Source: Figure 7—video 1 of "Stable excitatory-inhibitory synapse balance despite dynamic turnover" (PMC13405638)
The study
The authors build fluorescent reporters and tracking software to follow presynaptic and postsynaptic compartments, excitatory and inhibitory, over many hours in living primary hippocampal neurons from newborn C57BL/6J mice.

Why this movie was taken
Other movies in the paper use overexpressed reporters; here the inhibitory postsynaptic protein Gephyrin is tagged at its own gene with tdTomato by CRISPR/Cas9 knock-in (TKIT, delivered by AAV; shown green). Lentiviral HaloTag-Syb2, labelled with the far-red dye JF646 (magenta), marks presynaptic compartments; lentiviral mTagBFP2 (blue) is a cell fill. Colours are pseudocolours. No drug or stimulus is mentioned. Single panel, culture at 13 days in vitro. Resonant-scanning confocal, 60x objective, 1.5 µm Z-stack every 5 min for 15 h at 37 °C; the printed clock (HH:MM) runs from 00:00 to 15:00. Scale bar 20 µm. Each time point appears to be repeated about three times in the file.

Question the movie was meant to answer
How do endogenous Gephyrin puncta and Syb2 puncta behave over hours, in position, persistence and association with each other?

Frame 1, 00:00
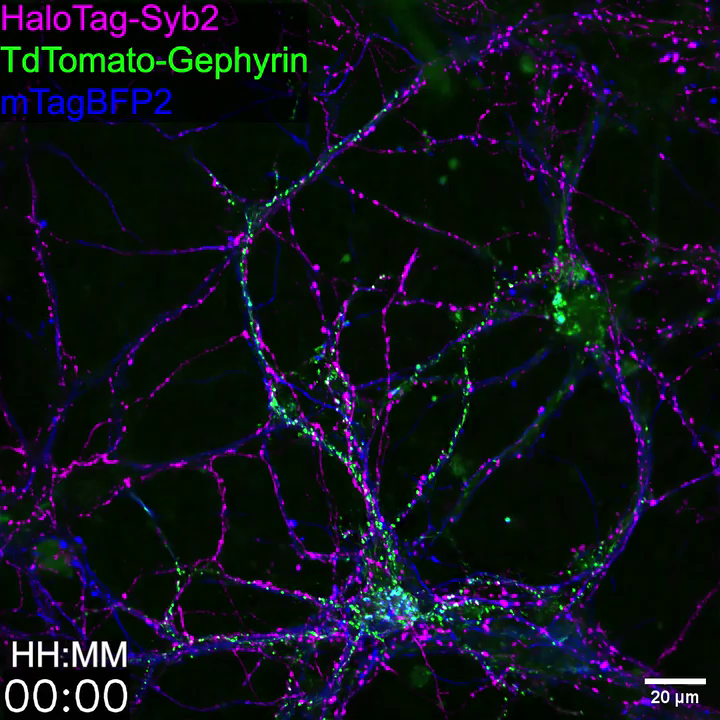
These are hippocampal neurons at 13 days in culture, an age when axons and dendrites are wired together but synapses are typically still forming and being remodelled. At an inhibitory synapse, GABA released from the axon opens receptors that Gephyrin, a self-assembling scaffold, holds opposite the terminal. Syb2 is the vesicle SNARE that drives transmitter release, and it marks excitatory and inhibitory terminals alike, so only some Syb2 puncta should face Gephyrin. Because tdTomato sits in the Gephyrin gene itself, scaffold levels should stay near normal, and the recording can ask how long endogenous clusters last, whether they move, and whether they keep their presynaptic partners.

The network already carries many apparent synapses. Gephyrin forms discrete clusters along selected dendrites and densely over the lower soma, while neighbouring mTagBFP2-filled processes have few, probably because only some neurons were edited. Syb2 is beaded along axons, as expected for vesicle clusters strung between thin shafts, and some beads touch or overlap Gephyrin; at this resolution that suggests apposition without proving a working synapse. Many Syb2 beads lack a Gephyrin partner, fitting excitatory terminals or unedited targets. The coarse clumps in the upper-right soma are probably not synapses; aggregates or autofluorescent lysosomes are possible.

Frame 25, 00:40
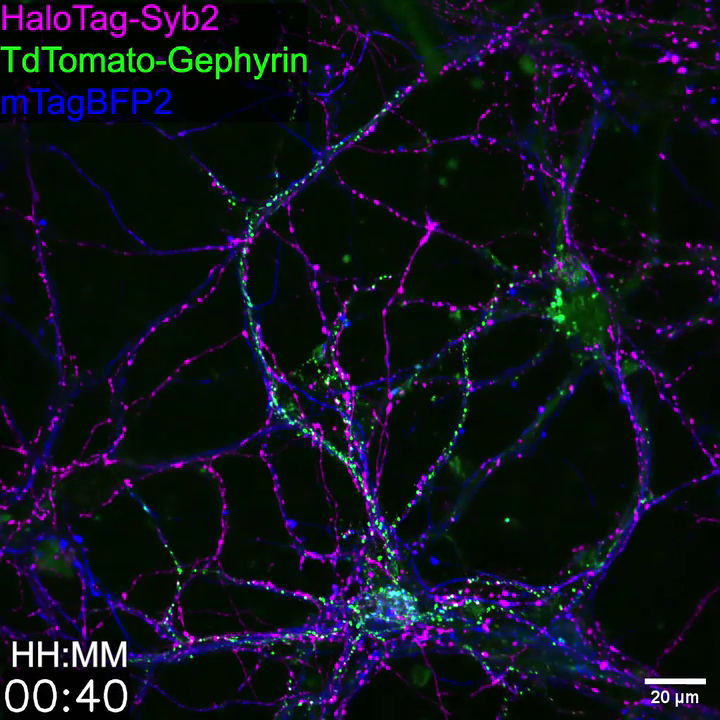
An axon is still growing through this partly wired network. Its Syb2-rich tip, probably a growth cone, advances several micrometres in the first 20 minutes, reaches a beaded axon crossing its path, and then largely stays there with a broader, splayed end. Growth cones elsewhere advance by actin-driven protrusion and microtubule entry, and often pause and spread on contact, so adhesion to the crossing axon is a likely explanation. Syb2 fills this tip and much of its shaft more continuously than in the beaded axons, suggesting vesicles or membrane in transit that have not yet settled into boutons. Syb2 alone therefore does not mark a synapse, and no Gephyrin cluster is evident at the contact.

Gephyrin behaves differently: its rows along the dendrites and over the lower soma keep nearly the same pattern. Scaffold clusters hold their places over 40 minutes, as expected for anchored postsynaptic sites, although molecules may still exchange within each one.

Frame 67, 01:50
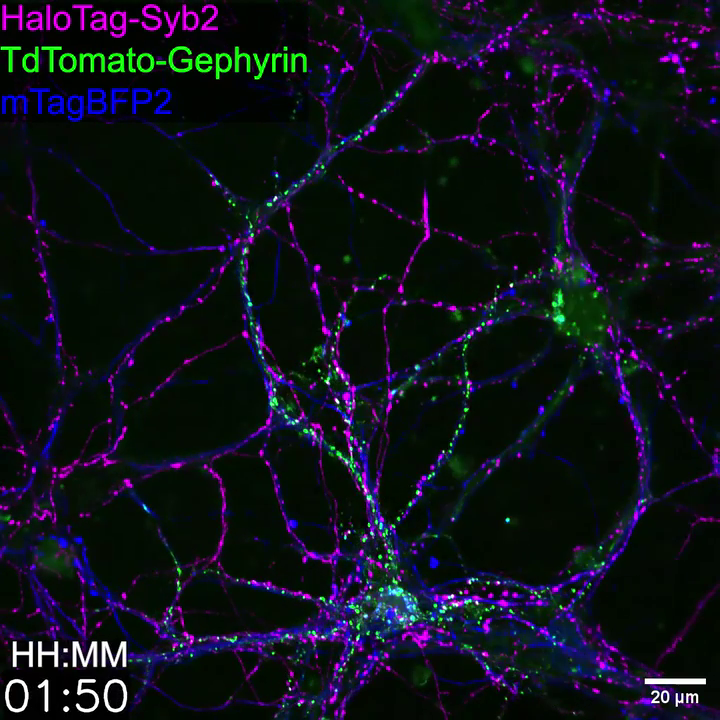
The axon's stop at the crossing fibre was a pause of only about 25 minutes, not a final docking. Already by 00:45 its splayed end has narrowed into a spike that passes the beaded axon and reaches about 9 µm beyond it. The tip then dithers, forking and shortening to 5-7 µm past the fibre until about 01:25, before steady extension resumes and brings a tapered, Syb2-rich process to about 15 µm beyond the contact. Such a change from spread to spike happens elsewhere when microtubules enter one favoured protrusion and actin-driven growth resumes. The growing axon also bends at the crossing, so its new segment leaves at a different angle, while the crossed fibre hardly moves, which suggests that it gives a grip without being pulled far. A bright Syb2 mass remains at the contact, but it could be membrane in transit as easily as a new bouton.

Gephyrin rows along the dendrites and over the lower soma still keep their overall pattern, with only small local shifts. Postsynaptic scaffolds therefore remain anchored while an axon nearby extends, and this growth has not visibly recruited Gephyrin at the crossing.

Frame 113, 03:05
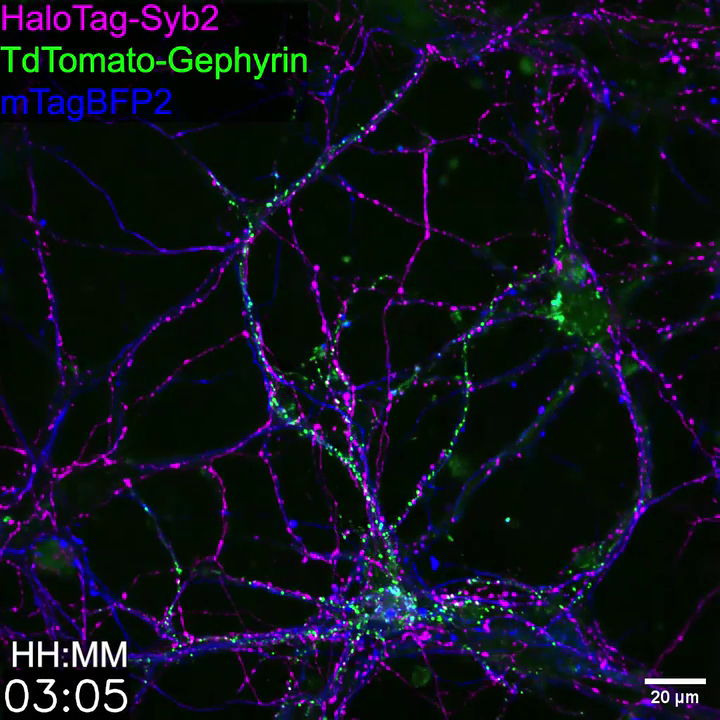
The growing axon has bridged the open space to a second axon. From the first crossing, its Syb2-rich process now runs almost straight for about 25 µm and meets another beaded fibre. Its tip advanced slowly at first, sending a thin protrusion ahead at about 02:10 and forking at 02:20-02:25, when a short side arm left the future shaft. It then crossed most of the remaining gap within about ten minutes and touched the fibre by 02:35; it gained roughly 10 µm over the interval. A growth cone elsewhere behaves the same way, sampling several directions before one protrusion wins. The tip then stays at this fibre, so contact has again coincided with a stop; adhesion is likely, but the first pause shows that this stop may not last. The straight shaft suggests tension between its two contacts.

Syb2 fills most of the new segment, with thicker packets among thinner stretches, so its vesicle or membrane supply has kept up with growth without yet sorting into clear boutons. No new Gephyrin cluster marks the contact, as expected if the axon has met another axon rather than an edited dendrite. Along dendrites and the lower soma, most Gephyrin rows persist, with Syb2 beads still beside many clusters, so existing inhibitory sites look stable over three hours.

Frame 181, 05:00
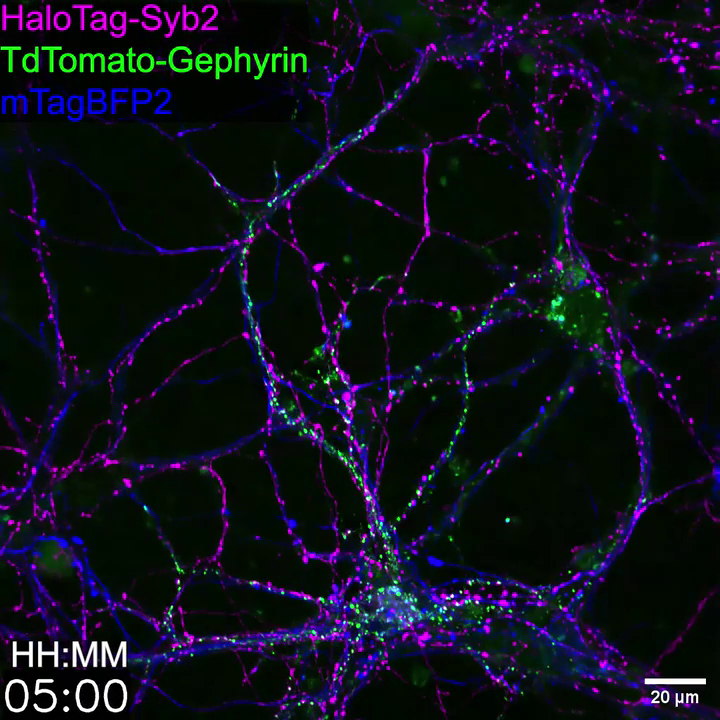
The growing axon has held its bridge between the two crossing fibres for more than two hours. Its Syb2-rich segment stays straight and attached at both ends, so this contact has far outlasted the first pause. Adhesion under tension remains the likely explanation. Syb2 in the segment is not static: thick packets form, shift and thin out from one quarter-hour to the next, as if membrane were moving along the shaft. No Gephyrin has gathered at either end, so neither contact shows signs of becoming an inhibitory synapse.

Another axon is also probing sideways. Left of the bridge, a beaded axon that already ran unbroken past this point at 00:00 has put out a short Syb2-rich arm from one fixed bead, visible by 03:50 and again around 05:00. Because Syb2 continues along the axon on both sides of the bead, a side protrusion, perhaps the start of a collateral, fits better than a vesicle pile-up or the axon's own tip.

Gephyrin keeps its rows along the dendrites and its dense array over the lower soma. Postsynaptic scaffold thus stays largely in place while the Syb2 supply around it shifts.

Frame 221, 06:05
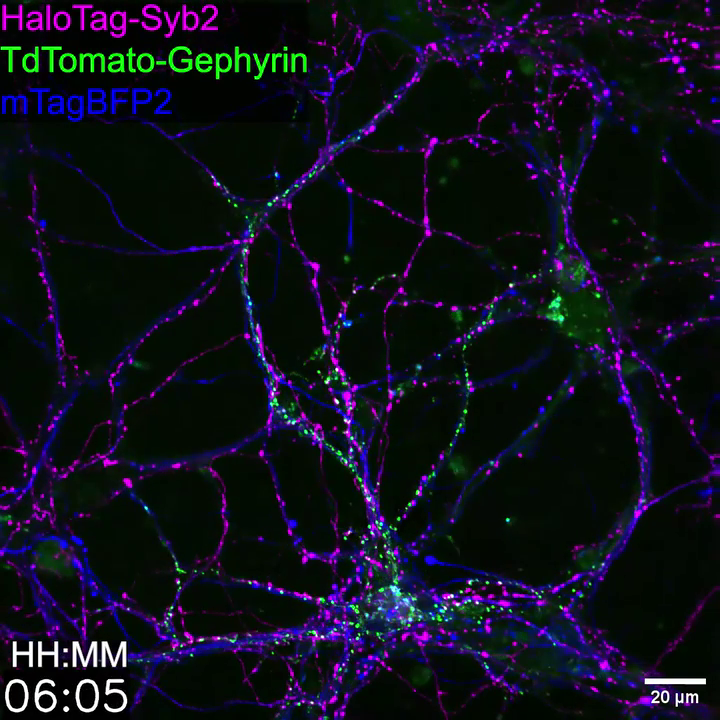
A packet of Syb2 travels up the bridging axon and passes its far contact. At 05:10 it fills the upper part of the shaft, by 05:20 it is packed against the second fibre, and from 05:25 to 05:45 it spreads about 5 µm beyond, leaving a bright mass where that fibre bends. The axon may be delivering membrane to this contact or starting to grow along the fibre. The shaft behind it is left thin and spotted at 06:05, so the spots mark emptying as plausibly as sorting into boutons. Neither contact has gained Gephyrin.

The Syb2-rich bead left of the bridge keeps probing from the same place. Its side arm lengthens to about 5 µm by 05:20, collapses by 05:25, spreads briefly again and then shrinks back to a bead, as expected of a side protrusion that has not been stabilised.

A neurite with little Syb2 has begun to grow. An mTagBFP2-filled swelling appears on the diagonal axon at 05:30, and by 05:45 it has become a straight process roughly 18 µm long, which then barely lengthens. Starting as a swelling at one point favours real outgrowth over a neurite drifting into the thin imaged volume.

Gephyrin rows on dendrites and soma still hold their overall pattern through six hours of this presynaptic remodelling.

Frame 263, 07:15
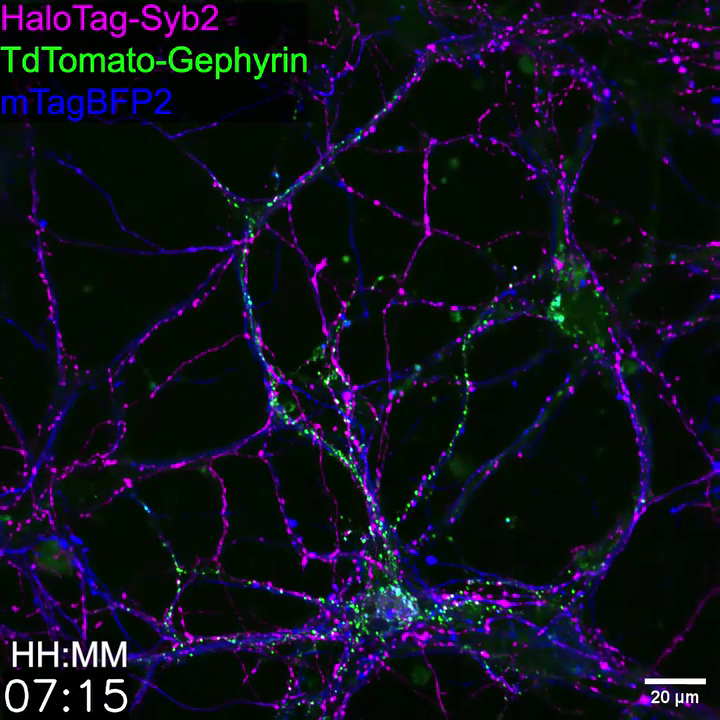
The mTagBFP2-filled neurite is now clearly an outgrowing process. It advances from roughly 20 to about 42 µm below the diagonal axon, close to 20 µm per hour, passes a thin Gephyrin-bearing process at about 06:40 without stopping, and carries a swollen tip, probably a growth cone, at 07:15. With little Syb2 along it, this neurite grows without a large visible vesicle cargo, unlike the Syb2-rich axon that built the bridge.

The bridging axon has been resupplied with Syb2 more than once. Its lower half is refilled by 06:15, thin stretches return by 07:00, and at 07:15 the shaft is again thick and continuous between its contacts. Vesicle membrane therefore probably moves along it in packets that come and go within 15-30 minutes. At 07:15 a short Syb2-bearing protrusion also leaves the middle of the bridge. The bridge stays straight and attached, and Gephyrin is still absent from both contacts.

To its left, the fixed bead has put out its side arm again and now keeps it for longer, which suggests a protrusion becoming more stable.

Gephyrin clusters along the main dendrites and lower soma largely keep their arrangement, many with Syb2 beside them, so established inhibitory sites outlast these swings in axonal supply.

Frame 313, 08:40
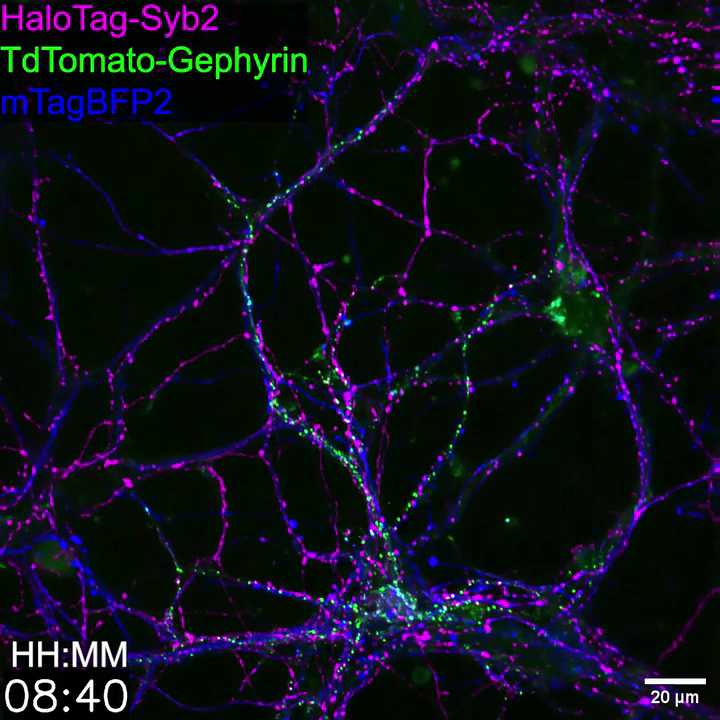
The mTagBFP2-filled neurite finds a partner and changes course. Its swollen tip waits at about 42 µm until roughly 07:50, beside another mTagBFP2-filled process, then turns and reaches a Syb2-bearing axon by about 08:10. From there it follows that axon downward, and by 08:40 it has grown about 60 µm in all. The shaft left behind in the open gap grows dimmer but remains visible, so the extension lasts. Turning onto another axon and tracking it is how fasciculation begins elsewhere; adhesion between the two is likely. The axon it joins appears to be the lower part of the one that built the bridge.

Further down, left of the lower soma, another probe is less successful. A Syb2-bearing protrusion from the elbow of a hooked axon spans the roughly 8 µm to the dendrite below at about 07:30, 08:00 and 08:25, but is short again at 07:45 and 08:10. Repeated growth and retraction is the simplest reading, though a thin permanent link that fills and empties is possible.

The first bridge remains straight, with Syb2 rising and falling, and without Gephyrin at either contact. The bead to its left keeps a sideways arm of a few micrometres.

Gephyrin rows on dendrites and the lower soma largely persist. The upper-right soma's clumps also stay in place but are slowly losing area, more like intracellular aggregates or lysosomes than a synaptic row.

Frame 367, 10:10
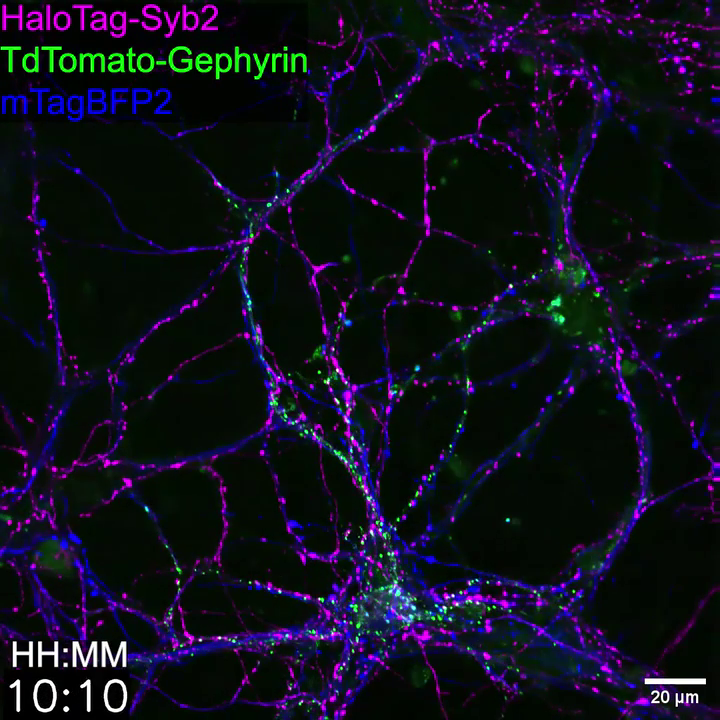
The mTagBFP2-filled neurite keeps growing along its partner axon. Its tip emerges below the next crossing by about 09:20 and at 10:10 forms a bulb close to the main Gephyrin-rich dendrite bundle, roughly 90 µm from its origin. Apart from its pause it has kept an average near 20 µm per hour, so contact with another axon guided it rather than stopped it.

The first bridge is still straight and attached after about seven and a half hours. Its Syb2 has thinned and refilled repeatedly, and a bright Syb2 spot has stayed at mid-shaft since about 09:20, with a small Syb2-bearing protrusion beside it at 09:50 and 10:10. That may be a site of branching, since collaterals elsewhere develop from axonal filopodia (PMC8899016). Above the bridge, the slanting strand between its upper contact and the large dendrite fills and empties of Syb2 within minutes; at 10:10 it is only partly filled. Losing Syb2 there need not mean losing the link. To the left, the fixed bead still has a sideways arm.

Near the lower soma, a compact mTagBFP2-filled body beside the hooked axon has become irregular and branched, perhaps a neurite tip beginning to probe, though a remodelling swelling is possible.

Gephyrin rows largely persist on the dendrites, with Syb2 beside many clusters. On the lower soma individual clusters shift slightly and some are no longer detected, but the array remains dense.

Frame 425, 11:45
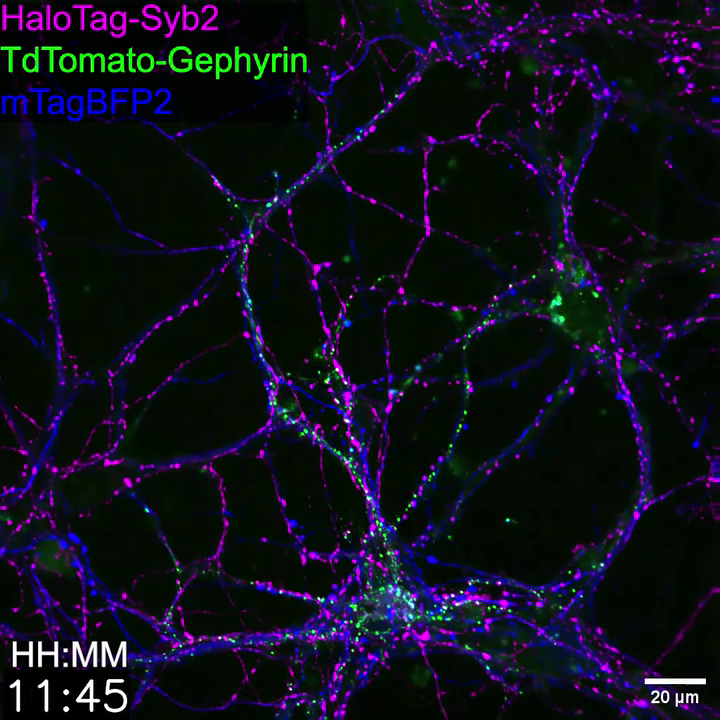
The long mTagBFP2-filled neurite reaches the main dendrite bundle. Its bulbous tip moves on from its 10:10 position and merges with the bundle from about 10:50, after some 100 µm of growth in a little over five hours. Beyond that point its tip can no longer be separated from its neighbours. The shaft across the open gap is still there, sometimes brighter, so this was lasting extension. Whether it meets the Gephyrin-bearing dendrite as a partner or only passes along it cannot be told.

On the first bridge, the small protrusion at mid-shaft reappears again and again at the same point and by 11:45 has become a blunt, Syb2-rich stub about 6 µm long. Repeated protrusion from one site, followed by the arrival of Syb2, suggests that a collateral is being stabilised there. The bridge itself stays attached, with Syb2 still varying along it. The slanting strand above it keeps filling and emptying, partly filled at 10:55 and nearly empty at 11:45.

The bead to the left has shortened its sideways arm. Beside the hooked axon, the irregular mTagBFP2-filled body is compact again, so any probing there was brief.

Gephyrin rows largely keep their order, with Syb2 still beside many clusters, so established scaffolds do not follow these short-lived presynaptic changes.

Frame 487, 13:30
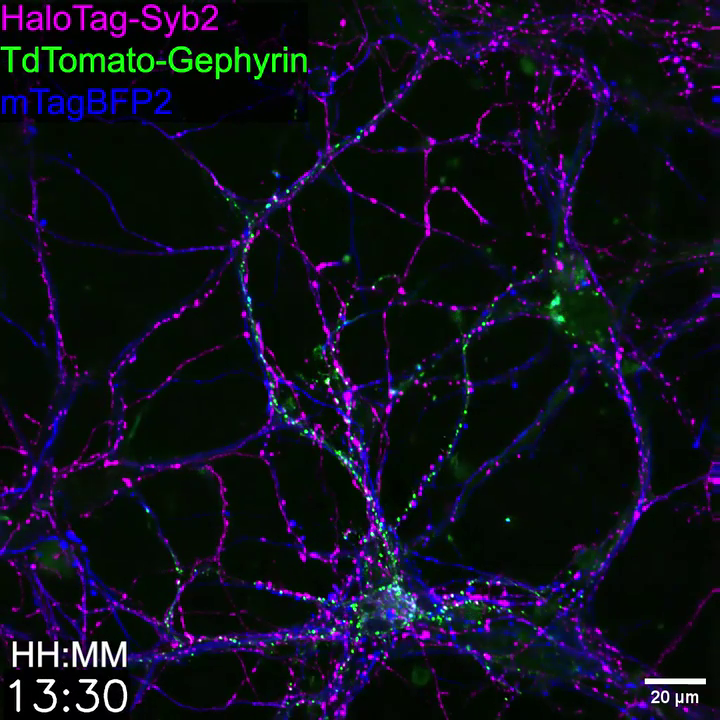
The bridging axon has put out a lasting side branch, so this stable link has become a starting point for further growth. The stub seen at mid-bridge at 11:45 carries a thick Syb2 mass outward, splays at its tip at about 12:05 and reaches roughly 10 µm by 12:15. It then turns back down into open space, and by 13:30 is about 25 µm long. It grew from the point where small protrusions had come and gone for hours, so a collateral built by actin protrusion and microtubule entry is more likely than a second axon that followed the bridge and turned off. From about 12:20 the arm and the lower shaft form one smooth curve, with the upper half of the bridge joined to it as a thinner side path. The bridge remains attached at both ends, but Syb2 falls by about a quarter both above and below the branch, as if vesicle membrane were being drawn into the growing arm.

The bead to the left has extended its sideways arm again, to about 8 µm. Left of the main dendrite, a thin diagonal axon that has spanned its gap since the start again shows patchy Syb2; this fits emptying better than retraction.

Gephyrin rows on the dendrites and lower soma largely persist, though fewer clusters are now detected than at the start, and no new cluster clearly marks the branch.

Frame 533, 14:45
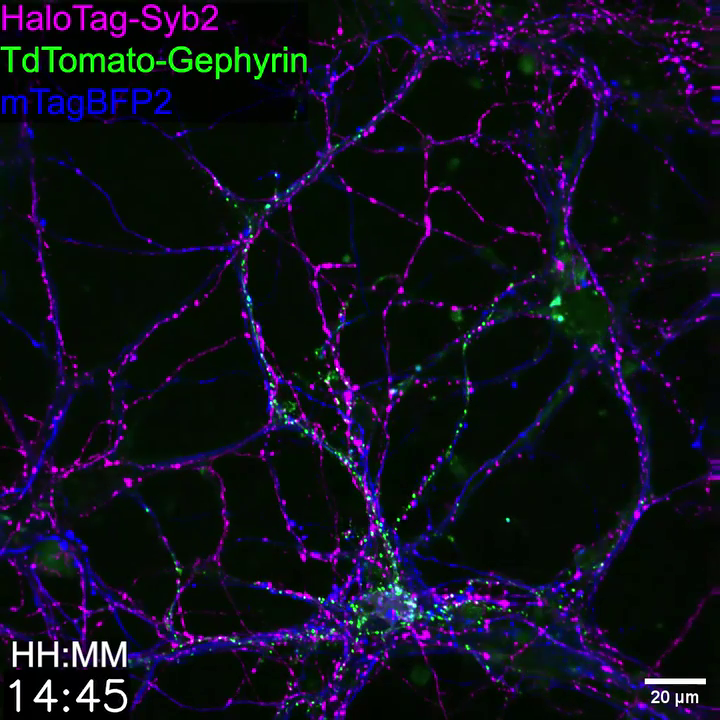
The bridge's new side branch has met another axon. Its Syb2-rich tip advances about 7 µm from 13:30, touches a thin beaded axon by 13:40-13:45 and splays there at 13:50. That axon already ran to the neurite bundle above the upper-right soma, and from about 13:55 Syb2 thickens along it for roughly 9 µm to the bundle's edge, where it stays. The branch has probably turned onto this axon and followed it, although Syb2 added to the older axon itself would look similar. Advance, spreading at contact and then a hold repeat what the parent axon did, so adhesion is again likely. A second Syb2-bearing process reaches down from the upper part of the bundle toward the same place several times, as at 14:10, and withdraws or empties each time. A Syb2 swelling remains where the branch met the thin axon while the arm behind it thins and breaks into spots. Such beading was reversible in the bridge, so these are not proven boutons, and no new Gephyrin cluster clearly marks the contact.

Left of the bridge, the sideways arm has lengthened from about 8 to 13 µm, and its tip now ends beside the long mTagBFP2-filled neurite. Gephyrin rows on the dendrites and lower soma still largely hold their pattern after almost 15 hours of axonal growth, pausing and resupply.

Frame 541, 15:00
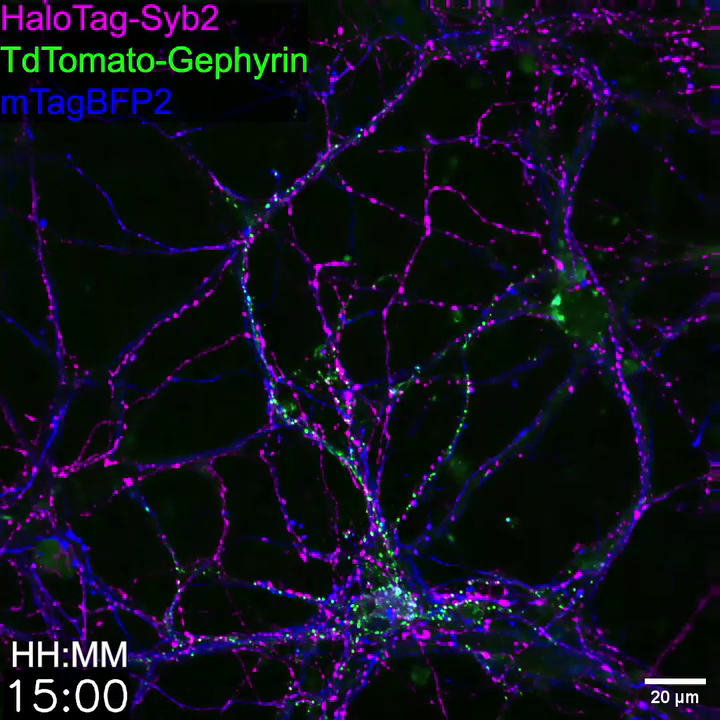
The network does little new in the last 15 minutes, and that helps separate its stable parts from its labile ones. The bridge's side branch stays at the bundle's edge, now for about an hour, which favours adhesion. Its Syb2, broken into spots at 14:45, is more continuous again, so vesicle membrane is probably still passing through rather than settled in boutons. The sideways arm to the left of the bridge holds its length of about 13 µm.

Gephyrin clusters keep their rows on the dendrites and their dense array on the lower soma, and none clearly marks the new contact. Over the 15 hours this stability is partial: about 60-70% of the early clusters still have a counterpart within 1 µm, and the number detected has fallen by about a quarter. The survivors kept about 95% of their brightness, so bleaching alone is an unlikely cause; loss, merging or slight shifts in depth remain possible. Syb2 puncta were about equally likely to be found again in place, but their number stayed level. The sharp contrast is therefore between settled sites and the few growing axons, not between Gephyrin and Syb2 as such. Among the most persistent Gephyrin clusters that began beside Syb2, about three quarters are beside Syb2 at the end, which suggests lasting partnerships. Whether they transmit needs functional recording.

